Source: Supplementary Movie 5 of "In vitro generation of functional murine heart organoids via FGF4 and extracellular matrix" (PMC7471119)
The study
The authors culture embryoid bodies made from mouse embryonic stem cells on a gel of laminin-entactin complex in serum-free medium with FGF4 (BMP4, BIO and LIF are added from day 9). They compare the resulting structures, which they call heart organoids, with embryonic mouse hearts in form, gene expression and function.

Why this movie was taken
It is part of the functional tests. One intact, living organoid at day 10 of culture was loaded with the dye Fluo8 AM (green, brighter when free calcium inside cells rises) and filmed in normal Tyrode's solution under a fluorescence microscope. Single panel, green on black; exposure 1/100 s. The frame interval, total duration and scale are not stated, and no clock or scale bar is visible in the frames supplied. The description does not say whether Pluronic F127 was used with the dye for this sample, which stem cell line it came from, or mention any drug. No parts of the organoid are labelled.

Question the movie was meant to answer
Does the calcium signal in the organoid change over time, and if so, where and with what pattern?

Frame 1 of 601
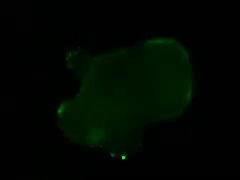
This organoid is a lobed mass of tissue grown from mouse embryonic stem cells. If it contains working heart muscle, its cells should cycle calcium with each beat. In embryonic cardiomyocytes generally, an action potential opens L-type calcium channels, the entering calcium triggers further release from a still-immature sarcoplasmic reticulum through ryanodine and, in some cells, IP3 receptors, and the rise drives contraction. SERCA and the sodium-calcium exchanger then clear it. Pacemaker-like cells start the cycle, and gap junctions pass the excitation on, so coupled muscle lights up together or as a wave. Fluo8 reports free calcium inside cells, so the recording tests whether such transients occur, which lobes take part and in what order.

At this moment most of the tissue looks to be at low calcium, compatible with rest between beats: the broad lobe and the body joining it to the smaller lobes are uniformly dim. Brighter stretches along the rim and a diffuse patch in one lower lobe could be calcium-rich cells, but better dye loading or thicker tissue would look the same. The intense specks at the margin are probably damaged, dye-filled cells or debris. One frame cannot separate resting muscle from non-excitable tissue; only change over time can.

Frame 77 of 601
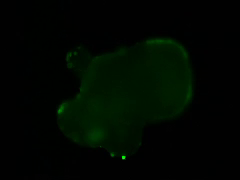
The organoid shows no calcium transient over this stretch. The broad lobe, the body and the smaller lobes all hold their dim level, and the outline does not shift as it would in a strong contraction. The slightly crisper rim and patch compared with the first frame reflect image compression, not rising calcium.

Because the rim and the diffuse patch in the lower lobe stay equally bright, they are unlikely to be muscle caught mid-beat, whose calcium should fall again as SERCA and the sodium-calcium exchanger clear it. Steady differences in dye loading or tissue thickness fit better, since AM dyes generally load outer cells best, although sustained high calcium in those cells is not excluded. The small side lobe carries several separate bright spots, probably individual strongly loaded or damaged cells.

The tissue may be in a long pause between beats or may lack excitable muscle here. With the frame interval unknown, a brief transient could also have gone unseen.

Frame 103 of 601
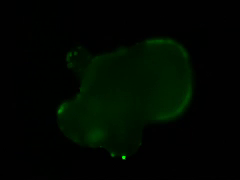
Cells along the lower outer edge of the broad lobe have just raised their free calcium, the first transient seen here. That edge stays at its resting Fluo8 level until frame 99, then by frame 103 a continuous arc of it brightens, with a faint glow in the adjoining tissue. The upper rim, the body and the smaller lobes do not change, so neither illumination nor compression explains it. The outline barely moves, so a focus shift is unlikely.

A rise within four frames or fewer, shared by a whole stretch of tissue, suggests electrically coupled cells firing together, probably cardiomyocytes admitting calcium through L-type channels and amplifying it from internal stores. A calcium wave in non-muscle cells remains possible, since the frame interval is unknown and no contraction is evident. The active edge may be near the starting site or simply the first part reached by excitation. This weakens the earlier idea that the broad lobe lacks excitable tissue; it was probably resting.

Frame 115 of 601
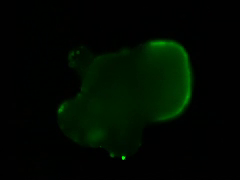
A calcium wave sweeps the broad lobe, and contraction follows it. From the lower edge the rise climbs the outer side by frame 105 and reaches the upper rim by 107, and the whole lobe peaks at about 109–111. This ordered spread suggests cardiomyocytes passing an action potential through gap junctions, each admitting calcium and releasing more from stores. The lower edge leads, though the true pacemaker could lie out of view.

Shortening seems to take the same order. By frames 105–107, with the upper wall barely active, the small lower lobes are tugged very slightly; from 107–109 the upper margin draws inward, the side lobe is pulled toward the body by nearly 2% of the organoid's length, and the lower lobes swing back past their resting place. Movement lagging calcium fits calcium binding troponin and engaging myosin, and makes a non-muscle wave much less likely. The lower edge is already fading, and decay is slower than the rise.

The body brightens faintly in step with the lobe, by about 13% nearby and less farther off. That graded glow is probably scattered light, so these parts may move passively.

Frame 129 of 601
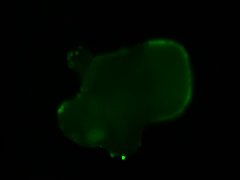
The broad lobe is clearing its calcium and relaxing, completing the beat. Fluo8 signal falls across its rim and interior through frame 129, lowest along the lower edge that fired first. The rise took only a few frames, but the fall reaches half at about frames 121–123 and is slowing. That fits rapid channel opening and store release followed by slower pumping; in cultured E10.5 mouse cardiomyocytes SERCA2 does about 90% of this removal, with a small share for sodium-calcium exchange [PMC9866089]. Dye buffering can stretch the tail.

Mechanical relaxation lags the calcium fall. The small side lobe stays pulled in until about frame 121, then moves back outward as the upper and outer margins of the broad lobe re-expand. Calcium probably has to leave troponin and crossbridges detach before elastic tissue recoils. This reversible sequence strengthens the cardiomyocyte reading.

The body's faint glow fades together with the broad lobe, as light scattered from it would. The lower-lobe patch had brightened by only about 3% and drifts back, too little to show that it joined the beat. The remaining rim glow may be mostly resting dye signal.

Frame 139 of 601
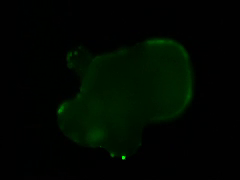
The broad lobe is in the late, slowing phase of its beat, with calcium approaching the resting level but not yet there. Fluo8 signal slips further along the outer side, the upper rim and the lower edge, and by frame 139 the lower edge still holds a little over a tenth of its rise. A flattening tail is what pumps and exchangers produce as free calcium nears rest and their rate drops, although slow release of calcium from the dye could contribute.

Mechanical recoil continues alongside it. The side lobe has returned about half of its displacement at frame 129 and about four-fifths at 139, and the upper margin spreads outward with it. Crossbridges are probably still detaching while the stretched tissue returns elastically to its resting shape.

The upper rim and the lower outer corner keep a brighter level than the lower edge, supporting the idea that part of their signal is resting dye. No new rise has begun anywhere, and the lower-lobe patch is nearly steady, so the tissue appears to be entering diastole.

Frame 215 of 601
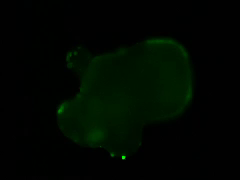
The broad lobe finishes clearing calcium and then rests in diastole, with no second transient. Fluo8 signal along its lower edge and outer side keeps falling slowly until about frames 165–190, then levels off, so a last small fraction of the calcium load takes far longer to clear than the bulk. Bleaching is unlikely to be the main cause, because the lower-lobe patch barely dims. Slow removal by SERCA and sodium-calcium exchange, perhaps prolonged by dye buffering, fits better.

The lower outer corner and upper rim remain bright through this long rest, strengthening the case for uneven dye loading or thickness. The side lobe settles slightly farther outward, consistent with late elastic recoil.

More than 110 frames have now passed since the wave began, so the muscle is excited only infrequently. Pacemaker-like cells may be depolarising slowly toward threshold, but Fluo8 does not report voltage, and no local calcium rise foreshadows another beat.

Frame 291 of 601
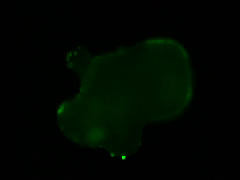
The broad lobe stays in diastole throughout, with no second calcium transient or contraction. Its Fluo8 signal remains near the resting level along the rim and in the interior, and neither its margin nor the small side lobe moves inward. The first transient took dozens of frames to decay, so a similar one would hardly have gone unnoticed here.

Roughly 190 frames have now passed since that wave began, longer than the quiet stretch before it, so the beat is either slow or irregular. Refractoriness alone is an unlikely cause, because calcium levelled off long ago; more probably no pacemaker-like cell has reached threshold, or its impulse has failed to spread. The SERCA-loaded stores could be ready for release, but resting Fluo8 cannot show that.

The body and smaller lobes also stay steady, giving no sign of an independent rhythm there.

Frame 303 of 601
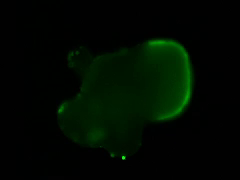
The broad lobe fires a second calcium wave and begins to contract, so the long quiet spell was a pause between beats. The lower edge is at rest until frame 295, has begun to rise at 297 and is bright by 299. The rise then climbs the outer side by 299–301 and fills the upper rim by 303, the same route and roughly the same pace as before. That repetition points to one recurrent starting site at or beyond the lower edge, probably pacemaker-like cells, with gap-junction-coupled cardiomyocytes carrying the impulse along an established path.

The small lower lobes are again tugged very slightly at about frame 299, and by 303 the side lobe and upper margin have moved inward. Shortening therefore follows the calcium front, as expected if calcium is engaging the contractile filaments.

About 195 frames separate the two onsets. This favours slow pacing over failed conduction, but a single interval cannot show regularity. The body again brightens faintly with the lobe and the patch hardly at all, so clear excitation remains confined to the broad lobe.

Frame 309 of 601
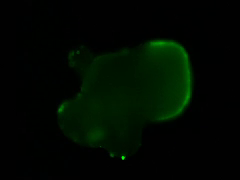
The broad lobe has passed the calcium peak of its second beat, while its muscle is still shortening. Fluo8 signal is close to its maximum around the rim at frames 303–304. By 307–309 it has fallen along the lower edge and outer side, while the upper rim, reached last, stays brighter. Recovery therefore begins where activation began, as expected if each region starts clearing calcium through SERCA and sodium-calcium exchange soon after its own release, although the upper rim's high resting signal exaggerates the contrast.

The upper margin keeps drawing inward and the side lobe is pulled further toward the body as calcium falls, so force again outlasts the calcium peak, probably because crossbridges attach and detach more slowly than calcium changes. Cells on the lower margin, first tugged one way, now shift slightly the other way, suggesting that the upper wall's pull is transmitted through the body. The body's faint glow peaks with the broad lobe and fades away from it, more like scattered light than a wave of its own, supporting passive movement there.

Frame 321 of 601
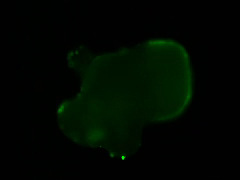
The broad lobe clears the calcium of its second beat and, near the end of the interval, begins to relax. Fluo8 signal falls steadily around its rim and interior from frame 309 onward, and the lower edge that fired first is again among the dimmest parts of the rim. The muscle nevertheless stays shortened for several frames: the side lobe nearly holds its pulled-in position until about frame 317, then moves outward by 319–321 as the upper margin of the broad lobe spreads.

This delay probably reflects calcium leaving troponin and crossbridges detaching before the tissue can recoil. Recoil starts roughly 20 frames after calcium onset, much as in the first beat, so the contraction cycle is reproducible although the pauses are long. Fading with the margins still drawn in also argues against movement or defocus as the cause of the calcium signal.

The lower-lobe patch stays nearly steady, with no clear sign of joining the beat.

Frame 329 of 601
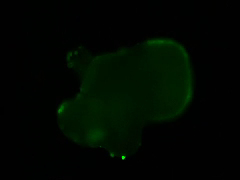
The broad lobe is in the main relaxation of its second beat, with its muscle lengthening while the last of the calcium is cleared. Fluo8 signal drops further along the outer side and lower edge and in the adjoining interior, but the step is small compared with the fall just after the peak. Slowing removal is expected as free calcium nears rest and gives SERCA and the sodium-calcium exchanger less to work on, though dye buffering could add to the tail.

The upper margin moves outward and the small side lobe shifts away from the body, continuing the recoil that had just begun. About 30 frames after onset, this matches the stage of the first beat, when recoil was also under way over a fading tail. The same cells therefore seem to repeat both the calcium and the mechanical cycle.

The lower-lobe patch holds its brightness, so general bleaching or dimmer illumination does not explain the broad lobe's decline.

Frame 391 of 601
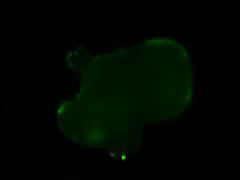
The broad lobe finishes clearing the calcium of its second beat and returns to diastole. Fluo8 signal along the lower edge and outer side keeps fading until about frames 360–370, then changes little. That is roughly 65–75 frames after onset, much as in the first beat, so the muscle removes its calcium load with similar kinetics each time. This suggests that SERCA and sodium-calcium exchange are coping without calcium building up between beats, although an uncalibrated dye could miss a small drift.

The side lobe and upper margin settle slightly farther outward, consistent with the last elastic recoil. The upper rim and lower outer corner again keep their residual signal, as expected of uneven dye loading or tissue thickness.

No third wave appears, and the body and lower-lobe patch are at rest. About 95 frames have passed since the second onset, less than half the previous interval of about 195, so this quiet is expected if pacing is regular; a beat near frame 492 would support that.

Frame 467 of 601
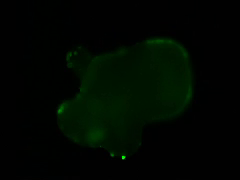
The broad lobe rests in diastole through this whole interval, with no third calcium wave and no contraction. Fluo8 signal along its lower edge, outer side and interior stays at the level reached after the second beat, and the margins and the small side lobe hold their relaxed positions. Since each earlier transient took more than 60 frames to clear, a similar one would not have slipped by.

About 170 frames have passed since the second onset, still short of the 195-frame first interval, so this silence is compatible with regular pacing but does not yet prove it. The flat baseline suggests that calcium entry and leak are balanced by removal through SERCA, sodium-calcium exchange and other pumps. Any pacemaker-like cells are probably drifting toward threshold, but no local calcium rise shows it at the lower edge, where both waves were first seen. The body and lower-lobe patch remain steady too.

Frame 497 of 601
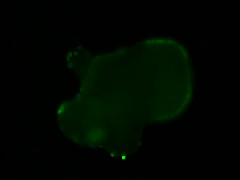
The broad lobe launches its third calcium wave close to when regular pacing predicted. Cells along its lower edge are still at rest at frame 495, but by 497 a continuous arc from that edge up to the lower outer corner has slightly raised its Fluo8 signal. The upper rim has not clearly brightened, and neither the upper margin nor the small side lobe has moved inward, so this is the start of activation, before contraction shows.

Onset falls about 200 frames after the second, close to the first interval of roughly 195. Two near-equal pauses and the same leading edge favour a pacemaker-like group of cells at or beyond that edge, depolarising to threshold at a fairly steady rate, over random firing. The abrupt rise after a flat baseline fits a threshold-triggered action potential rather than slow calcium leak. Three beats remain a small sample, and the real rate is unknown. The body and lower-lobe patch stay silent.

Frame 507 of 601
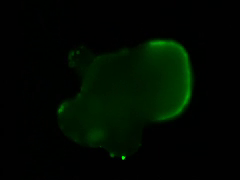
The broad lobe carries its third calcium wave to completion and contracts, repeating the route of the first two. At frame 499 Fluo8 signal is high from the lower edge to partway up the outer side while the upper rim is still near rest. By 501 the upper rim has risen too, and the whole rim is near its peak by about 503–505. A front that crosses the lobe in a few frames, far less than the transient lasts, in the same direction each time, fits an action potential conducted between coupled cardiomyocytes better than slow calcium diffusion, although the true speed is unknown.

At 499 the small lower lobes are again tugged very slightly, before the upper wall is active. The side lobe barely moves before frame 500, then is drawn toward the body by 504 and further by 507 as the upper margin pulls inward and the lower lobes swing back. Shortening thus follows the calcium front, and the lower edge is already starting to fade, probably as SERCA and sodium-calcium exchange clear it.

The body brightens only faintly with the lobe and the patch by a few percent, with no front of their own.

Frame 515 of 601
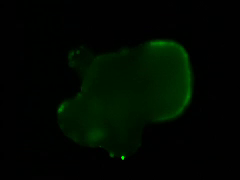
The broad lobe is clearing the calcium of its third beat while its muscle stays shortened. Fluo8 signal falls steadily from frame 507 to 515 along the outer side, in the adjoining interior and most visibly along the lower edge, which fired first and is again the dimmest part of the active rim. The upper rim fades too, but keeps the residual signal seen at rest. SERCA and sodium-calcium exchange are probably removing calcium in each region soon after its own release, as in the second beat.

The small side lobe holds its pulled-in position and the upper margin shows no outward recoil, while spots on the lower margin shift only slightly. Only about 16 frames have passed since the upstroke, and the earlier beats began recoil at about 20, so sustained shortening is expected: crossbridges probably remain attached although calcium is falling. The lower-lobe patch stays steady, which argues against dimmer illumination.

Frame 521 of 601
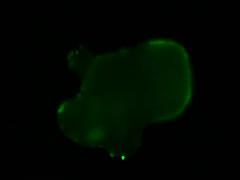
The broad lobe starts to relax from its third contraction while calcium is still being cleared. Fluo8 signal falls further along the outer side, the lower edge and the adjoining interior, and the upper rim fades too. The muscle stays shortened until about frame 519, when the upper margin begins to spread outward and the small side lobe begins to move away from the body. Both movements are clear by 521.

Recoil therefore begins about 20 frames after the upstroke, as in both earlier beats. So the delay between calcium rise and relaxation is nearly constant, which suggests that calcium removal and crossbridge detachment run at similar rates each time. The outer side hardly shifts, so the stretch may be taken up mostly by the upper wall and the more compliant side lobe, although a projected view cannot show movement in depth. The lower-lobe patch stays steady, again with no transient of its own.

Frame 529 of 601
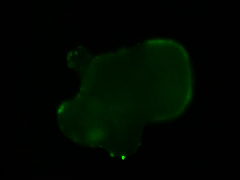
The broad lobe is in the main relaxation of its third beat, lengthening while its cells clear the remaining calcium. Fluo8 signal falls further along the outer side, lower edge and adjoining interior, and the upper rim dims too. The side lobe moves farther from the body, and the upper margin continues outward. The bright upper rim also slides back toward the body at its inner end, suggesting that this wall re-extends along its length as crossbridges detach and the stretched tissue recoils.

Stretching could thin the rim and dilute its signal a little, but fading began before recoil, so falling calcium remains the main explanation, probably through SERCA and sodium-calcium exchange. At about 30 frames after the upstroke, the first two beats were also recoiling over a fading tail, so this third beat is keeping the same schedule. The lower-lobe patch holds nearly steady, with no transient of its own.

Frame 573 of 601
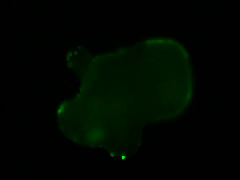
The broad lobe clears the rest of the calcium from its third beat and settles back into diastole. Fluo8 signal along the lower edge, the outer side and the adjoining interior falls noticeably until about frame 551, then creeps down along the rim until about 565–573. That is some 70–75 frames after onset, close to the earlier beats given how gradually the tail flattens. SERCA and sodium-calcium exchange therefore appear to return the cells to a similar baseline each time, with no sign of progressive calcium overload, although the uncalibrated dye cannot give absolute levels.

The side lobe and upper margin settle slightly outward, probably as the last crossbridges release and the tissue recoils elastically. The lower outer corner and upper rim keep their resting brightness, again pointing to uneven loading or thickness.

The body and lower-lobe patch are back at their resting level. If pacing stays near 200 frames, the next beat would fall around frame 700, beyond this recording, so continued quiet would not mean that the pacemaker had failed.

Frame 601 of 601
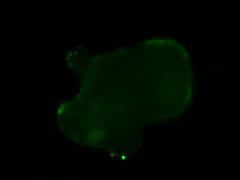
The broad lobe rests in diastole to the end of the recording, with no fourth calcium wave or contraction. Its Fluo8 signal stays near baseline, and the margins and side lobe hold their relaxed positions; the small changes in texture are compression. Only about 105 frames have passed since the third onset, roughly half a cycle, so silence is what regular pacing predicts.

Overall, calcium in this organoid does change over time. Three waves, about 195 and 200 frames apart, each crossed the broad lobe from its lower edge to its upper rim, with shortening close behind. That pattern fits coupled cardiomyocytes driven by a slow pacemaker-like source at or beyond that edge, though neither voltage nor cell identity was measured, and the unknown frame interval leaves the true rate open.

The body and lower-lobe patch never showed a clear transient of their own, only a faint brightening in step with the broad lobe that is probably mostly scattered light. They may lack excitable muscle, but poor dye loading or deep tissue could also hide activity.

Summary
The organoid behaves as a lobed tissue with one clearly excitable region, the broad lobe. Free calcium there, reported by Fluo8, rose in three waves, starting at about frames 101–103, 295–297 and 495–497. Each began at the lower edge, climbed the outer side and reached the upper rim within several frames, with peaks near 109–111, 303–304 and 503–505. Contraction followed in a similar order: a very slight tug on the small lower lobes came first, then the upper margin and side lobe were drawn inward, and they began to recoil about 20 frames after onset, while calcium was still falling. About 90% of the calcium rise had gone within roughly 45 frames, and the tail took about 65–75 frames or a little longer to settle, followed by a long rest that lasted to frame 601 after the third beat.

This sequence fits coupled cardiomyocytes: a pacemaker-like source probably triggers an action potential, gap junctions spread it, channel entry and store release raise calcium, troponin engages the filaments, and SERCA and sodium-calcium exchange restore rest. These molecular steps are known from heart muscle, not measured here; in mouse embryos, store release contributes to the transients only from heart looping onward [PMC5059139]. The body and lower-lobe patch brightened only faintly, in step with the broad lobe.

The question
Yes, the calcium signal changes over time, and the movie answers this clearly. Frames 1 and 601 show the broad lobe at rest, frame 507 shows it near peak calcium, and frames 139 and 321 show it clearing. Where and with what pattern are answered partly. Calcium travels from the lower edge to the upper rim in all three beats (frames 103–111, 297–304 and 497–504), at intervals near 195 and 200 frames. Three beats suggest regularity but cannot establish it, and without a frame interval or scale neither rate nor conduction speed can be given. Near-silence elsewhere may mean no excitable muscle, or activity hidden by poor loading or depth.

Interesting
First, the lower edge led every wave. It may contain or adjoin a pacemaker-like focus. I am confident of the order, but unsure of the source, which could lie out of view. Optical voltage mapping, HCN4 staining and local ablation or pacing would test it.

Second, strong transients stopped short of the body and lower-lobe patch. The relative rise, about twofold or more along most of the rim, falls to about 13% in the body next to the lobe and to a few percent farther away, with no wavefront of its own. That gradient is what scattered or out-of-focus light would give, though weak activity in deep tissue would look similar. The broad lobe may be a separate muscle compartment, or conduction may fail at its border. In the study's voltage map of another organoid (day 11), one region is active before another at the opposite end, so two excitable compartments are possible in this culture. Absence of movement would not settle it either: in the mouse cardiac crescent, calcium waves cross non-contractile tissue [PMC5059139]. Pacing the quiet regions, caffeine-evoked calcium release, and troponin T and connexin staining after sectioning would separate the options.

Third, the active signal was strongest in a narrow rim with a diffuse interior glow. This could mean a muscle wall around a cavity or non-muscle core, but superficial dye loading, edge thickness and scattering are equally plausible, so confidence is low. Light-sheet calcium imaging with a genetically encoded indicator, followed by sectioning, would decide.

